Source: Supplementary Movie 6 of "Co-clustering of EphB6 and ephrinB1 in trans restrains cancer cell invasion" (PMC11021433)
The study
The authors put EphB6, an Eph receptor without kinase activity, and ephrinB1 into separate sublines of the human breast cancer line MDA-MB-231 (doxycycline-inducible), mix the two sublines and film living cells to see how they interact.

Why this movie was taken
It follows contacts between the two kinds of cell over time by lattice light-sheet microscopy, shown as maximum-intensity projections. Cyan is wild-type EphB6 tagged with mNeonGreen; magenta is ephrinB1-HaloTag labelled with the dye JF646. Where both signals overlap the merge looks white or pale. After a title card, the left panel shows the whole field with a white box; the three right panels appear to enlarge the box: merge (top), EphB6 (middle), ephrinB1 (bottom). The printed clock, apparently h:min:s, reads 00:59:50 at the end. The scale bar is unlabelled; it is 10 µm in the related figure.

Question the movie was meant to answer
What happens over time where EphB6 cells and ephrinB1 cells meet, and which cell do any structures between them come from?

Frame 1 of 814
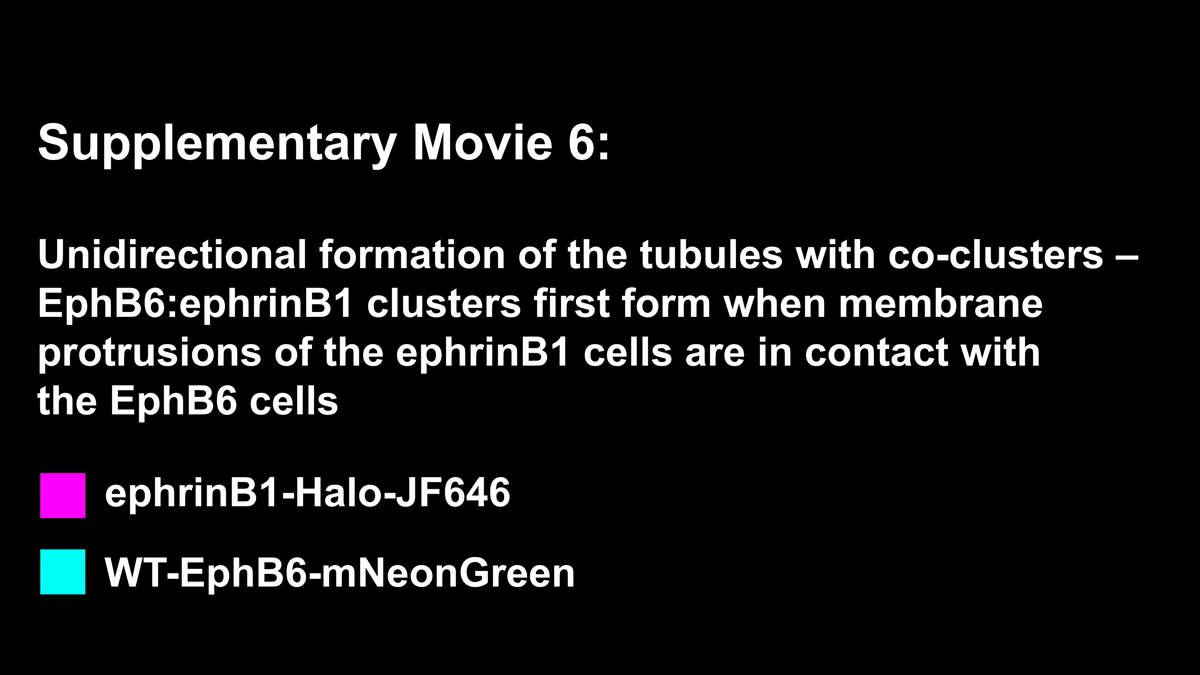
The system is a pair of MDA-MB-231 breast cancer sublines that signal by touch: one carries EphB6, the other ephrinB1. Both proteins span the plasma membrane, so the receptor can bind its ligand in trans only where two cells meet. In other Eph–ephrin pairs, binding gathers both partners into clusters that signal into both cells, often through the receptor's kinase, and remodel actin. The cells then separate by cleaving the complexes or by engulfing them, sometimes with a piece of the neighbour's membrane. EphB6 has no kinase activity, so any response on its side must run through partner proteins, possibly other Eph receptors, or through ephrinB1's own cytoplasmic tail.

Because each tag is made by only one subline, mNeonGreen marks EphB6 membrane and JF646 marks ephrinB1 membrane. Signal found together reports co-clustering or transfer, although in a projection it could also come from membranes lying at different depths.

No cells are visible yet, so their starting state is unknown. The title card gives the authors' conclusion: co-clusters first form where protrusions of ephrinB1 cells touch EphB6 cells, and tubules then arise in one direction. The footage must show which membrane reaches out, where clusters appear, and which cell supplies the tubules.

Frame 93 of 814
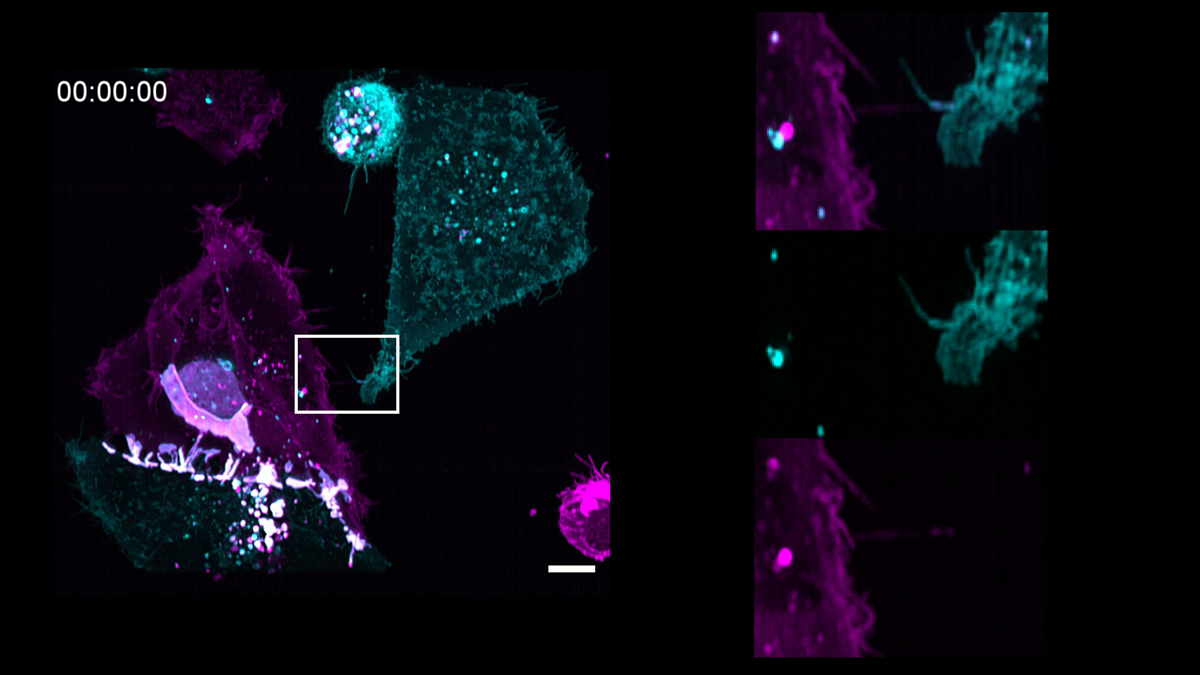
At the start of filming, the cells already show two stages of contact. Along the older border, EphB6 and ephrinB1 are packed into intense shared clusters, while both stay dim over the free membrane, as expected if binding in trans traps them there. Finger-like tubules carrying both proteins run from this border across the ephrinB1 cell. That direction fits outgrowth from the EphB6 side, but a still cannot show which cell made them. A broad, smooth-edged double-positive bar also lies over the middle of the ephrinB1 cell, joined to the border by thin strands; it is probably another large contact, but the projection hides which membranes build it. Double-positive vesicles crowd the EphB6 cell just behind the border, probably complexes engulfed with some ephrinB1 membrane. EphB6 puncta over the ephrinB1 cell hint at some uptake the other way too, unless they lie on its surface.

The boxed gap holds a much younger contact. A hair-thin ephrinB1 protrusion spans it, and small ephrinB1 spots at its far end coincide with a pale patch on a filopodium at the EphB6 cell's narrow tip. This is probably a first small co-cluster; no tubule is visible there yet.

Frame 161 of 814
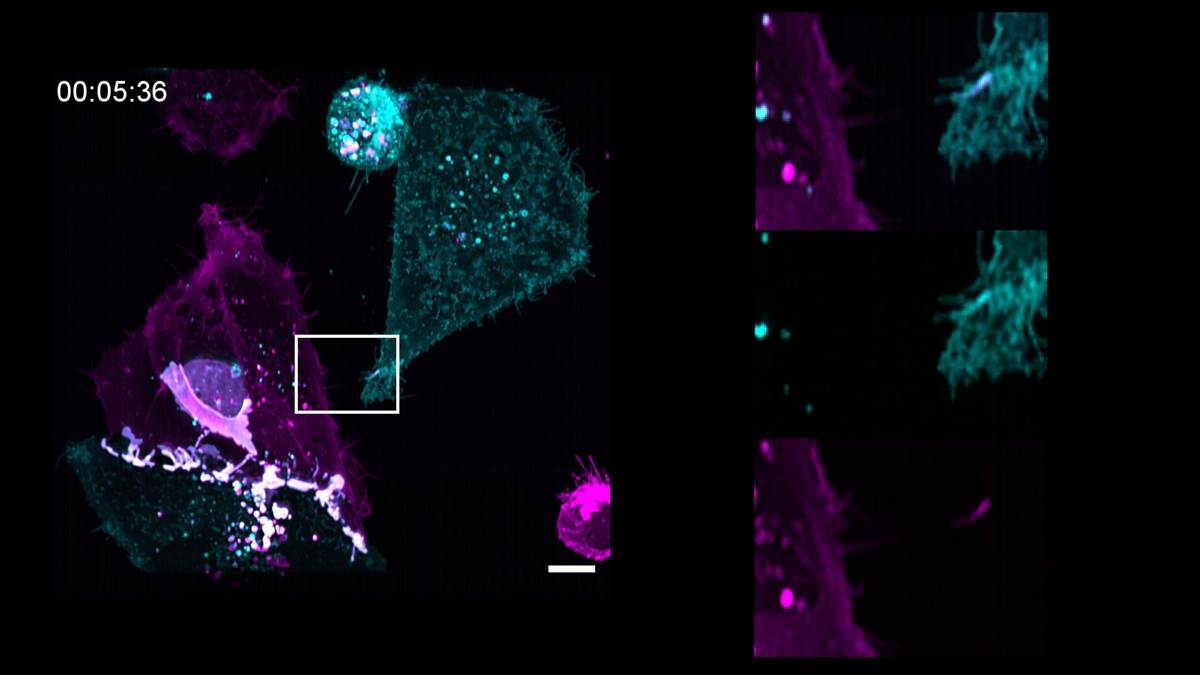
The young contact has gone from touch to a co-cluster: both proteins have gathered on the EphB6 tip at the end of a very thin ephrinB1 tether. In the first minute or so the ephrinB1 protrusion and an EphB6 filopodium overlap along about 4 µm; by about 1:40 ephrinB1 has drawn together on the EphB6 tip, and EphB6 there is already about twice as bright as the membrane around it, among the brightest 1% of the tip from about 3 minutes. Bound ligand probably traps diffusing receptor. A second ephrinB1 protrusion meets another EphB6 filopodium around 1:40–2:40 and shares a small patch with it, but the two part without leaving a cluster, so touch alone is not always enough.

The cluster then varies between a spot and a 2 µm streak along an EphB6-rich ridge. Around 5:00–5:36 the middle of the tether falls to the limit of detection, while its stump and the part still attached to the cluster stay aligned. A thinned tether is likelier than a torn one, but this interval cannot exclude tearing or cleavage.

The EphB6 tip keeps probing and does not collapse, so this contact caused no obvious repulsion. At the older border the double-positive tubules bend and change outline but persist, so they are dynamic structures, not fixed debris.

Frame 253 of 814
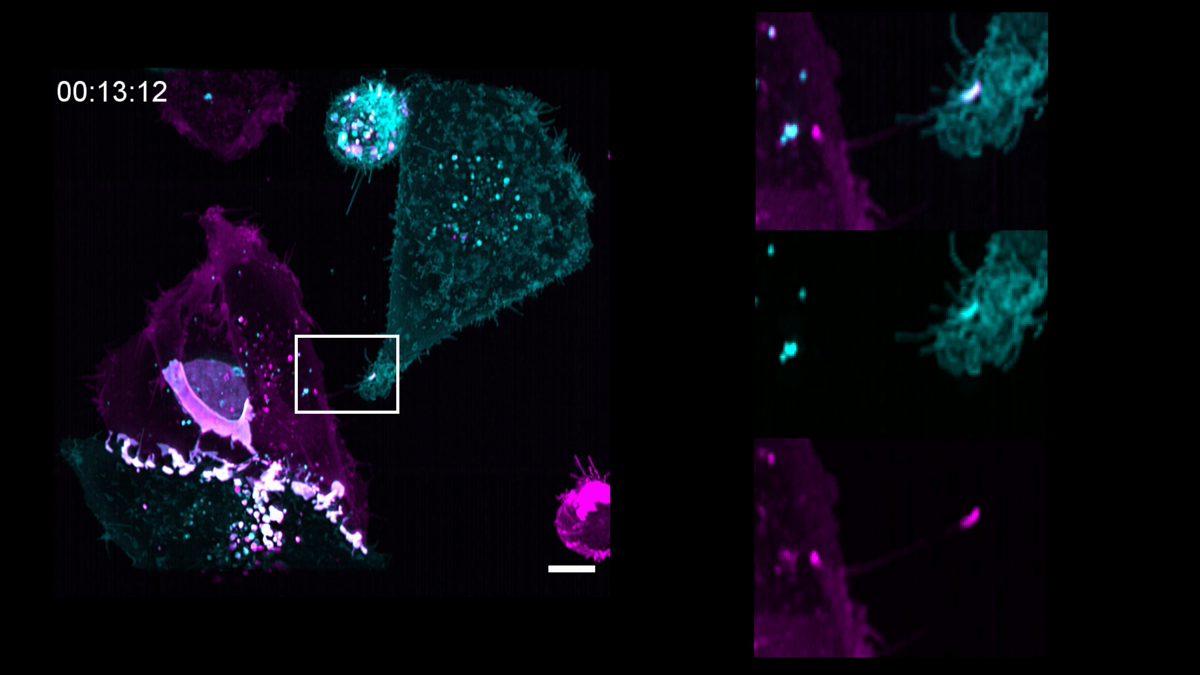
EphrinB1 is now loading into the co-cluster while EphB6 there stays at the level it had already reached. Between about 5 and 13 minutes the cluster's ephrinB1 roughly triples and its area nearly doubles, whereas its EphB6 remains about 2 to 3 times that of the membrane around it. Binding sites may therefore have been available early, with ligand supplied gradually along the ephrinB1 protrusion, although growth of both membranes within the contact would look similar. The cluster keeps changing shape between a 1 µm spot and a streak of about 2.5 µm, and is compact at 13:12. No tubule has grown from it.

The tether can again be traced across the gap from about 6 minutes, so ephrinB1 can reach the cluster by moving along this membrane. New protrusions returning to the same site could add ligand as well. Neither cell recoils.

Inside the ephrinB1 cell's outline, EphB6-rich puncta travel and gather near the facing edge, which fits vesicles carrying transferred receptor better than surface debris. At the older border the tubules become stubbier but still point into the ephrinB1 cell.

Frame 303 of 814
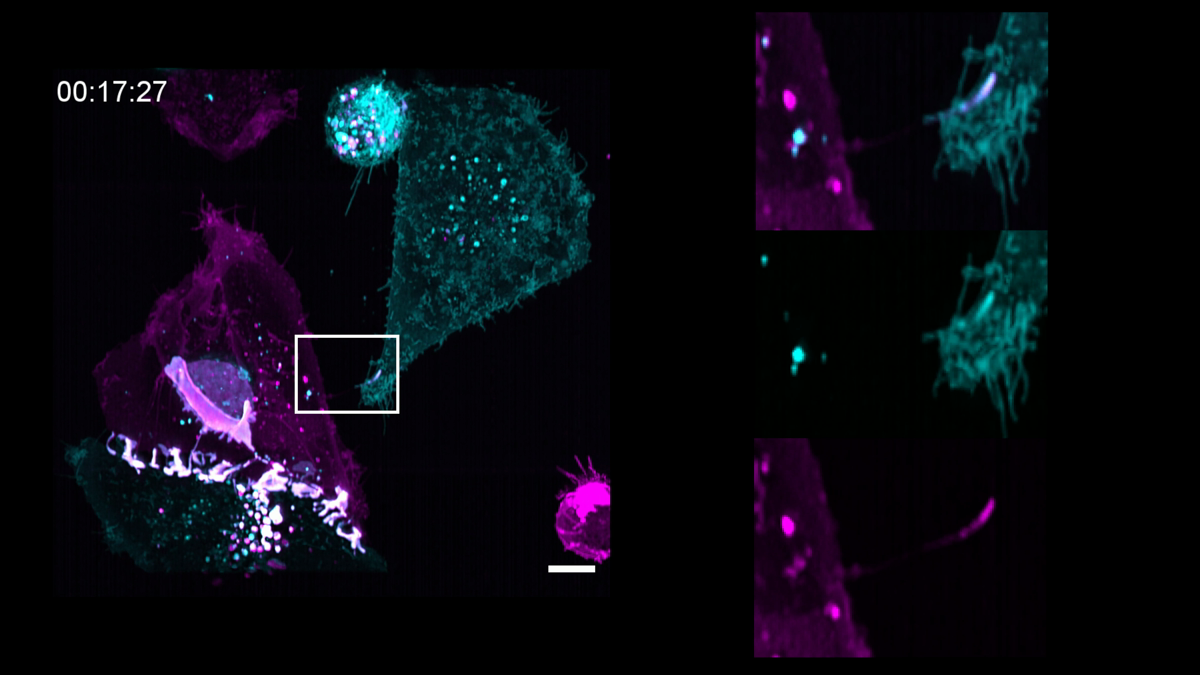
The young contact is tethered, and its co-cluster is now spreading along the tether. A thin ephrinB1 protrusion stays visible across the gap, and by 17:27 it runs into the ephrinB1 streak on the EphB6 tip, so the ligand most likely sits on the end of a protrusion still joined to its cell.

From about 13:45 to 14:40 an EphB6 filopodium overlaps this protrusion a few micrometres in front of the cluster and a small double-positive spot forms there, in line with the cluster. The contact can thus add receptor–ligand pairs ahead of its main site. Until about 15:12 the cluster stays compact. It then lengthens into a curved streak of about 3.5 µm, while its EphB6 becomes slightly less concentrated. Receptor and ligand probably bind along more of the overlap, or traction draws the cluster out; neither needs a new tubule.

From about 15:57 the EphB6 tip extends longer filopodia, some into the gap, so the contact still causes no collapse. None of these carries a visible cluster. At the older border, the tubules thin and loop again, showing continued membrane remodelling.

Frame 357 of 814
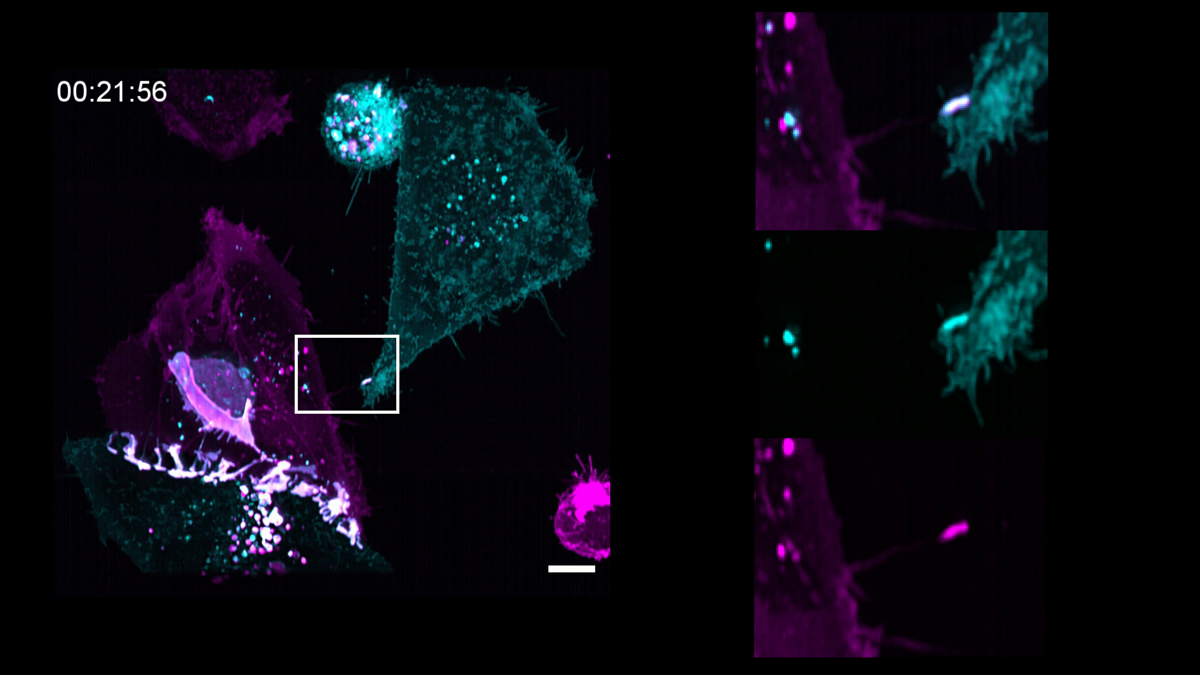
The co-cluster regains its EphB6 and pulls together, so its earlier stretching was a reversible change of shape and not steady spreading. From 18:12 the curved streak straightens into a rod, and by 19:34 EphB6 along it far outshines the surrounding tip. More receptor is probably being trapped by bound ephrinB1. The rod then shortens into a compact body by 21:11, which packs both proteins into less area, although tilting toward the viewing axis would look similar.

By 21:56 the cluster has lengthened slightly and swung outward, projecting from the EphB6 tip toward the ephrinB1 cell in line with the thin ephrinB1 protrusion. That alignment suggests tension along the tether, but could also mark an EphB6 filopodium beginning to carry the cluster outward. It is too short to call a tubule.

Over the ephrinB1 cell, the double-positive bar begins to change too: by about 20–22 minutes several short double-positive fingers project from its edge facing the older border. Co-clustered membrane is therefore sprouting at a second, much larger site. Neither cell at the young contact withdraws.

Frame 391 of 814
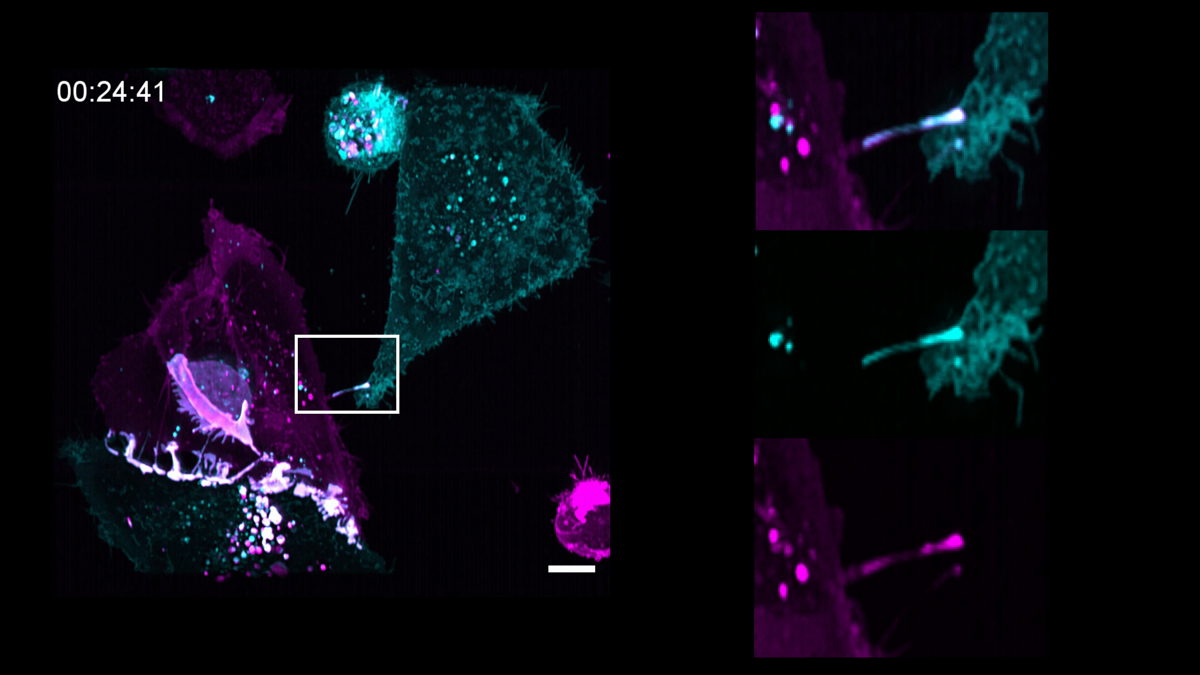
The EphB6 cell is now growing a tubule out of the co-cluster, along the bridging ephrinB1 protrusion and toward the ephrinB1 cell. The outward swing at 21:56 was its beginning. By 22:56 a thin EphB6-positive shaft projects from the cluster, and by 24:41 it nearly reaches the facing cell's edge, growing from about 2 to 8 µm in under three minutes. EphB6 is continuous from the tip cell into the shaft, so that cell supplies its membrane.

The cluster stays brightest at the base, while ephrinB1 is stronger along the shaft than on the bare protrusion. Receptor and ligand are probably zippering together as the tubule advances. Actin polymerization could drive it, as in filopodia, but traction from the tether could also draw membrane out.

Around 22:26 a second ephrinB1 protrusion approaches the lower EphB6 tip, and a small double-positive spot then persists there: probably another co-cluster, without a tubule so far. In the same minutes the double-positive bar over the ephrinB1 cell sprouts short fingers along more of its edge, so outgrowth from co-clustered membrane is not unique to this contact, although the source of those fingers is hidden.

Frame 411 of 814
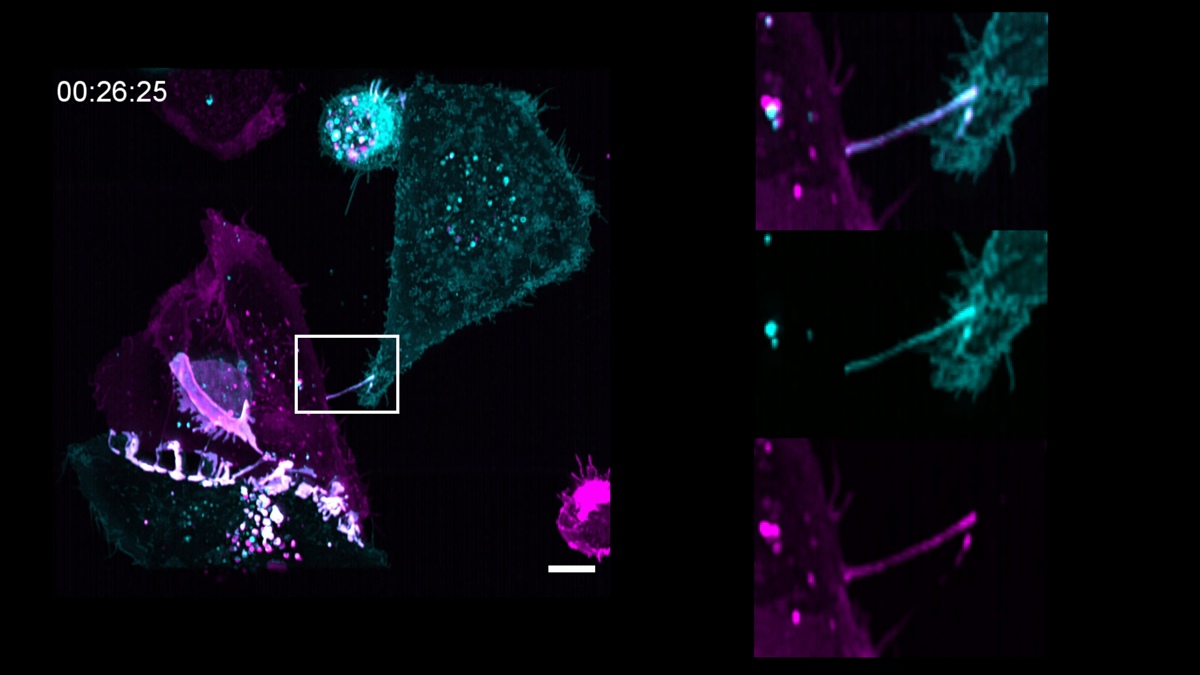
The EphB6 tubule completes its crossing, reaching the ephrinB1 cell's edge by about 25:55, and then holds at roughly 10 µm without visibly entering that cell's outline. It had gained only 2 to 3 µm since 24:41. Part of that gain comes from its base shifting back toward the EphB6 cell body, so the tip itself has slowed. The tubule also straightens, suggesting that it is stretched between two attached ends, although a straighter actin core would look similar.

The co-cluster at the base thins and dims while both proteins become more even along the shaft. Complexes are probably being drawn or diffusing out of it into the tubule, whose EphB6 membrane remains continuous with its cell of origin.

The second co-cluster lasts and brightens, alternating between spot and short streak. A faint, broken ephrinB1 line again runs from it toward the ephrinB1 cell, so that protrusion may have thinned rather than withdrawn. No second tubule crosses the gap yet.

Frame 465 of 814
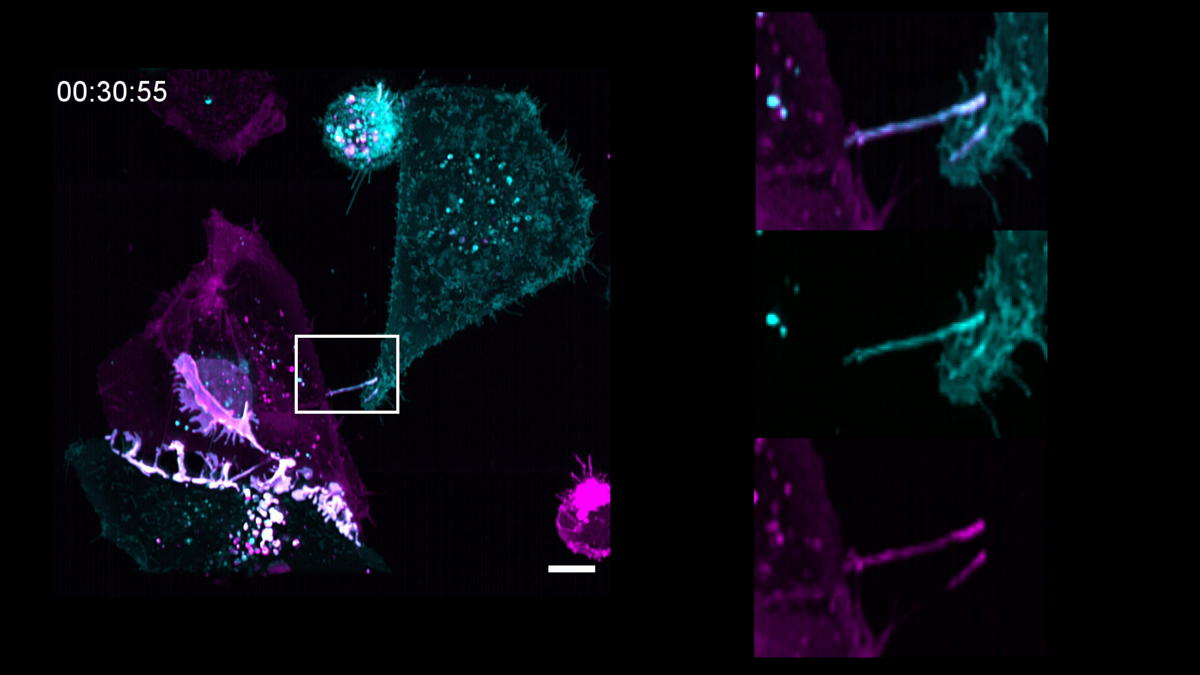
The EphB6 tubule has changed from growing to holding, keeping its length near 10 to 11 µm for over four minutes with its tip still at the ephrinB1 cell's edge and no clear advance inside. A stable attachment there probably holds it. It is not constantly taut: at 30:10 it waves and kinks near the ephrinB1 cell, then largely straightens by 30:55, so tension must fluctuate as either cell shifts, or its core is flexible.

Complexes redistribute along it in both directions. By 27:55 the base brightens again into a rod while the distal shaft dims. From about 28:15 a beaded front rich in both proteins then advances outward, covering about 6 µm by 30:34 at roughly 2.6 µm/min, so the base resupplies the shaft, although new binding could contribute. This rate is close to that of the tubule's own growth.

The second co-cluster compacts around 28:32, then lengthens to about 3.5 µm, reaching the EphB6 tip's margin and pointing toward the ephrinB1 cell. The first tubule began from a similar alignment, but this one has not left the tip. Meanwhile the fingers on the double-positive bar over the ephrinB1 cell lengthen to roughly 3 µm.

